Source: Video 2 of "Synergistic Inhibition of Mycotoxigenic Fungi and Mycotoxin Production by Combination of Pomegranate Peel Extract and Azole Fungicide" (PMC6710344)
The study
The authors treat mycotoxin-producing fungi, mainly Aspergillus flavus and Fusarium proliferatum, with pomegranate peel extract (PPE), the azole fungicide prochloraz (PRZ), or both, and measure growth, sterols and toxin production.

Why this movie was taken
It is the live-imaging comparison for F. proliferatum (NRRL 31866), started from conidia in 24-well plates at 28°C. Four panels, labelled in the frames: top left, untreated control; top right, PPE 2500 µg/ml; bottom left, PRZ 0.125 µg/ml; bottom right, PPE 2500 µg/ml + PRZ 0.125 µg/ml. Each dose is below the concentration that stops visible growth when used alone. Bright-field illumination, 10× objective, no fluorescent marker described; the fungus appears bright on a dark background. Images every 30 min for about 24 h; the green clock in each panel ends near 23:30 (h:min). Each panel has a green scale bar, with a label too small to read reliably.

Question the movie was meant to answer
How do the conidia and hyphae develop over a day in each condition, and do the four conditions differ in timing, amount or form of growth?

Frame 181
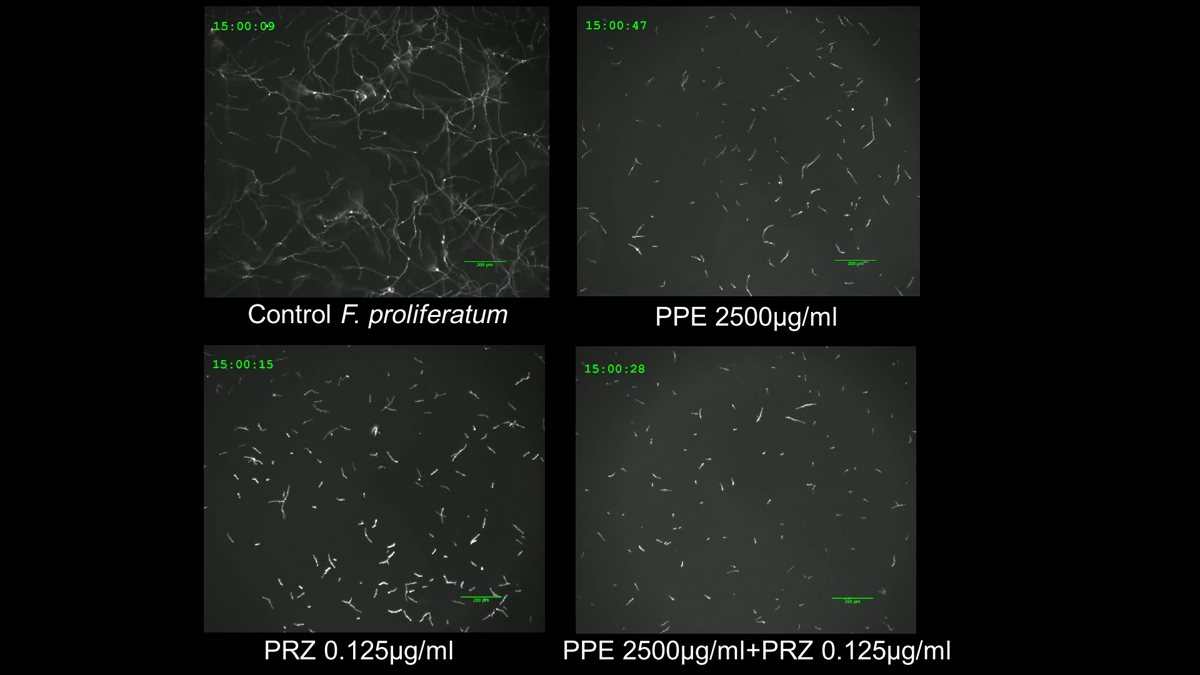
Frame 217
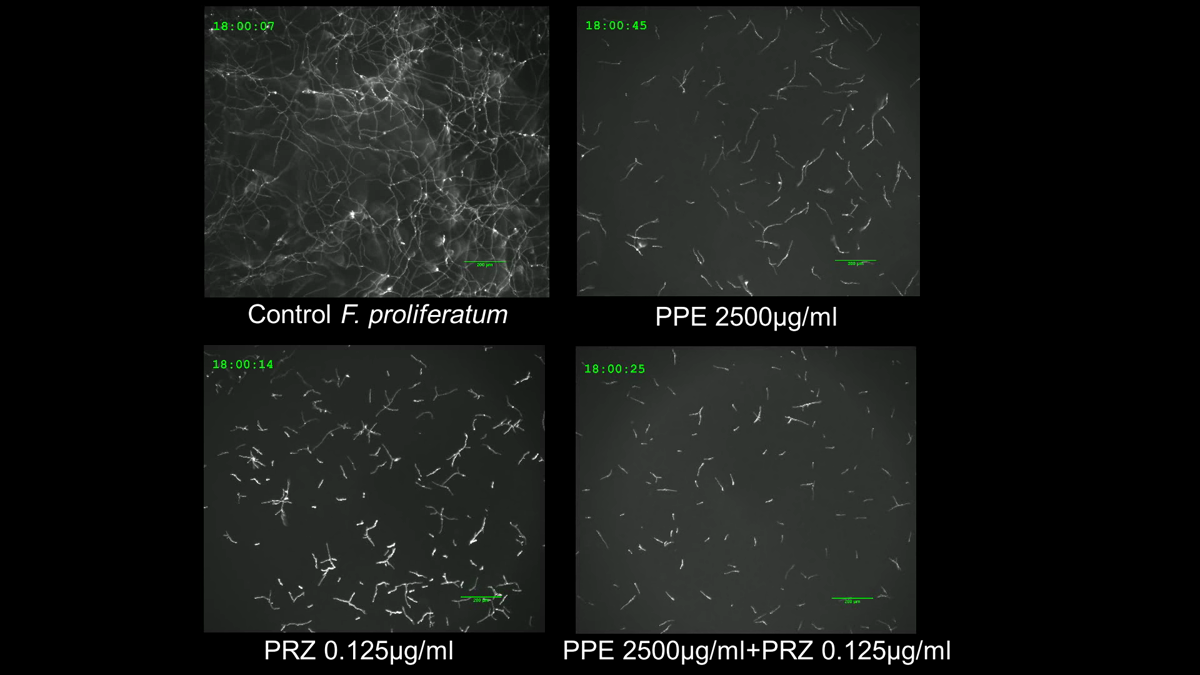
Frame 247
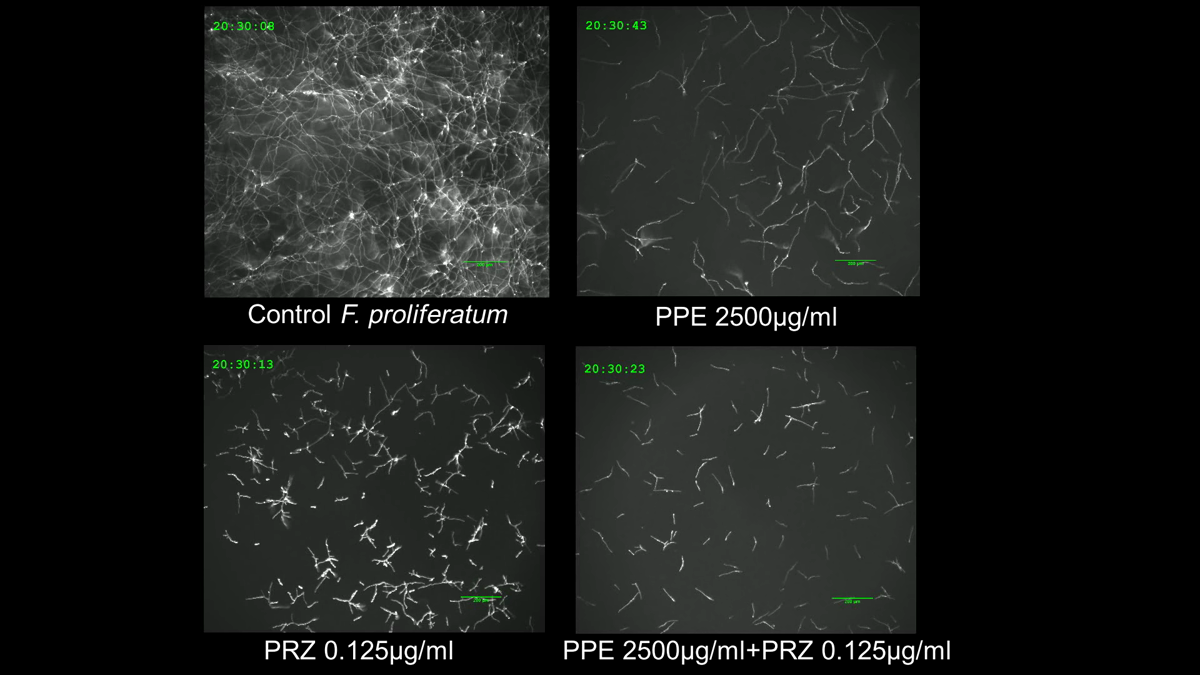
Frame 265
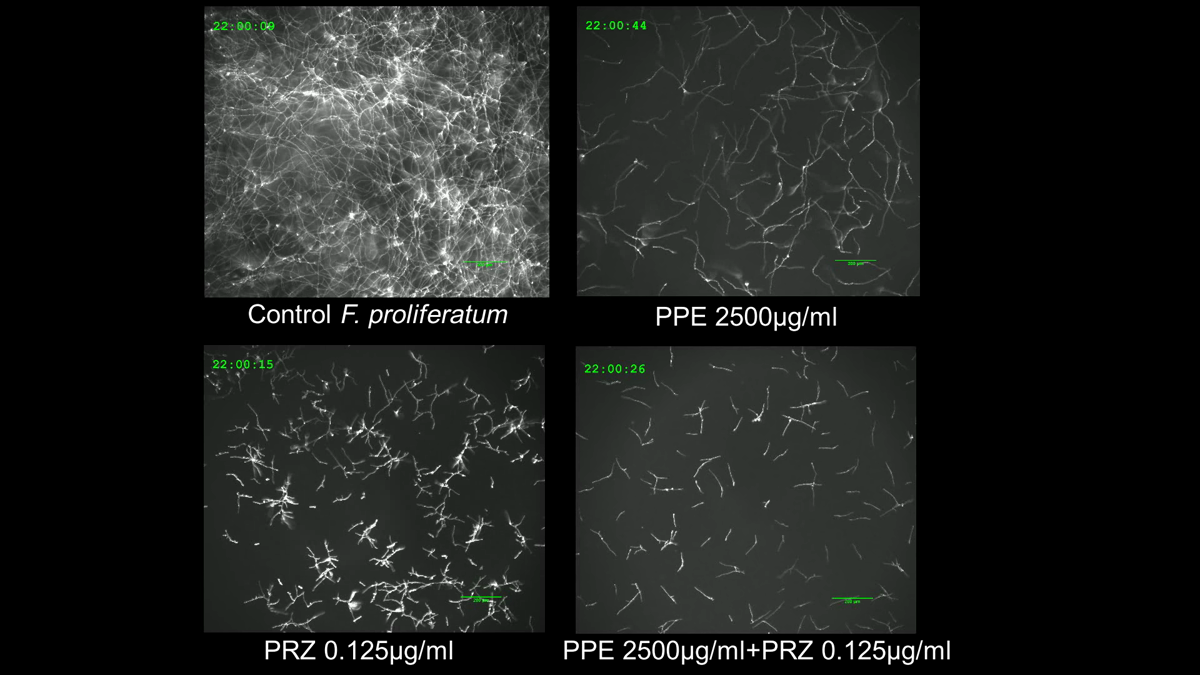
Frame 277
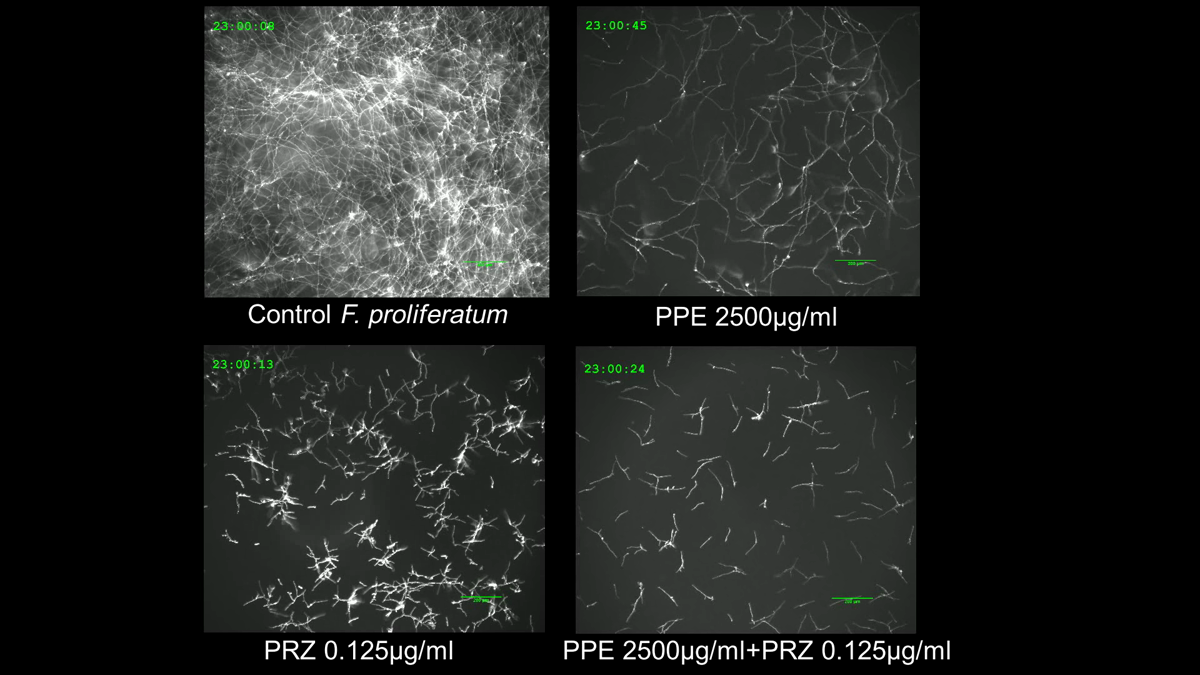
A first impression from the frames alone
PPE appears to cancel the extra branching that prochloraz provokes, so the pair is not PRZ form plus PPE delay. Seen: from about 15 h PRZ germlings become stout, multi-armed, bushy clusters. Germlings under both agents stay slender, mostly separate and sparsely armed to 23:30, although the PRZ dose is the same. The notes' matched-length comparison argues against small size as the whole cause. Known: branching often rises when apical growth is disturbed. Inference: PPE may block branch-site initiation, lower the effective azole dose (binding, reduced uptake), or slow growth enough that tips no longer outrun sterol supply. The last two would be partial antagonism in form within a pair that restrains growth more strongly.

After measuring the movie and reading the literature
Pomegranate extract reduces fungicide-induced hyphal branching
In one filmed well per treatment, Fusarium germlings given pomegranate peel extract plus prochloraz carry fewer branches per length of hypha than germlings given prochloraz alone, as the source paper already says; branching is reduced, not abolished, and the cause is untested.

The first reader saw Fusarium germlings become bushy under prochloraz (PRZ) but stay sparse when pomegranate peel extract (PPE) is added. This is real, and the source paper already says it. The main limits: one well per treatment, no PRZ dose series or free-drug measurement, and no A. flavus test, because those germlings stay too short.

I skeletonised isolated germlings that trace to one conidium and compared tips at equal total length. Below 80 um all treated wells look alike. At 110-150 um, 49 PRZ germlings average 2.66 tips, 28 combination germlings 2.16 and 36 PPE germlings 2.08; PRZ differs from the combination (p=0.0004), and the combination does not differ from PPE (p=0.54). Control germlings of 100-170 um have 2.14 (n=24). The gap remains when germlings are stratified by germination time (p=0.002) and in sparse areas. Small size or late start is therefore not the whole cause.

'Cancels' is too strong. In shuffled, unlabelled crops I scored branches in 12/17 PRZ, 8/19 combination and 3/18 PPE germlings; that PRZ-combination difference is not significant alone (p=0.11). At 80-110 um it is absent (p=0.13).

Counted by age after reaching 20 um, first branching does not differ detectably between PRZ and combination (36 and 12 events, p=0.33), although within a common 12-16 h germination window 5/23 PRZ and 1/17 combination germlings were branched at 8 h. The age comparison is thus too thin to decide whether PPE suppresses branching or whether hyphae are simply longer when branches come. The control overlaps too early to give the normal age of branching. Mechanism is untested.

One detail sits oddly with the paper, which reports slower elongation in the combination, 6.36 against 9.47 um/h. Here, at 8 h of age, combination germlings are longer, 91 against 67 um (n=34 and 76, p=0.026). At 4 h there is no clear difference (p=0.11), nor at 4 or 6 h in the common window, the fastest tips are alike, and merging removes long germlings. Weaker effective prochloraz is possible but disfavoured by the checkerboard (FICI 0.25).

The paper's text says the combination eliminates the hyper-branching and infers different modes of action; Fig. 2 shows it in insets. Figs 1-4 were viewed; supplementary plots S1 and S2 could not be displayed. Eight searches found no second azole and plant-extract case. What is added is matched counting of a reported effect, not a new phenomenon.

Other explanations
1) Size or late start alone. Against: matched-length gap and stratified test (p=0.002). For: under 80 um all wells are alike; age-matched branching does not differ (p=0.33). About 0.1 as sole cause, but it contributes to the visible contrast.
2) PPE suppresses branch initiation (the paper's separate modes of action). For: PPE alone is sparse by length; 1/17 vs 5/23 in the matched window. Against: PPE vs PRZ by age p=0.78, combination vs PRZ p=0.33. Events too few to exclude. About 0.25.
3) PPE lowers effective azole dose. For: longer germlings at equal age at 6-8 h. Against: checkerboard FICI 0.25, PRZ MIC lowered 16-fold; p90 tip speeds at 22-23 h are alike (16.8 PRZ, 17.4 um/h combination). Free PRZ unmeasured. About 0.15.
4) Crowding or clumps: gap remains in sparse germlings (2.70 n=28 vs 2.24 n=18) and single-conidium objects. Clumps do enlarge the impression by eye.
5) Brightness or threshold artefact: unlikely, same direction under five settings and by eye. Remaining 0.05 for 4 and 5 together.
A single-well effect cannot be excluded by this movie; the paper reports three experiments.

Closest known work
Nearest, opened: PMC6710344, the source, states the same observation from the same movie. What is left as new is only the length-, age- and germination-matched counting, and that the loss of hyper-branching is partial. It cites Pappas and Fisher 1979 and Zhang 2018 for azole hyper-branching and Hu 2018 for erg11; these were not opened. PMC6078979 (opened, passages): azole growth arrest and wall patches in A. fumigatus; other species, no extract. PMC3666115 (opened, word search, no match on branch or hypha): azole sensitivity and ERG5. PMC9697653 (abstract opening only): mutations relieving sorbose-induced hyper-branching. Eight literature searches found no other azole plus plant-extract pair with this result; absence from these searches is weak evidence.

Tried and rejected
First skeleton pass rejected: fixed threshold blurred bright PRZ hyphae. A 30-min pooling run gave no output and was redone at 1 h spacing. Length-class growth rates (20-40 um, PRZ 3.2 vs combination 7.0 um/h) not used: stalled PRZ germlings are counted repeatedly; at 70-110 and 110-180 um the rates are alike (15.0 vs 14.7; 20.6 vs 19.2). Tip speeds: combination median higher at 20-23 h (6.4-8.0 vs 4.8-5.5 um/h), similar at 12-16 h; they miss tips above 45 um/h and mix new branch tips with old. My earlier wording that branches appear at their usual time, and that delay explains much of the contrast, is withdrawn: only 8 control germlings could be followed to 6 h of age, and the stratified test leaves a clear gap.

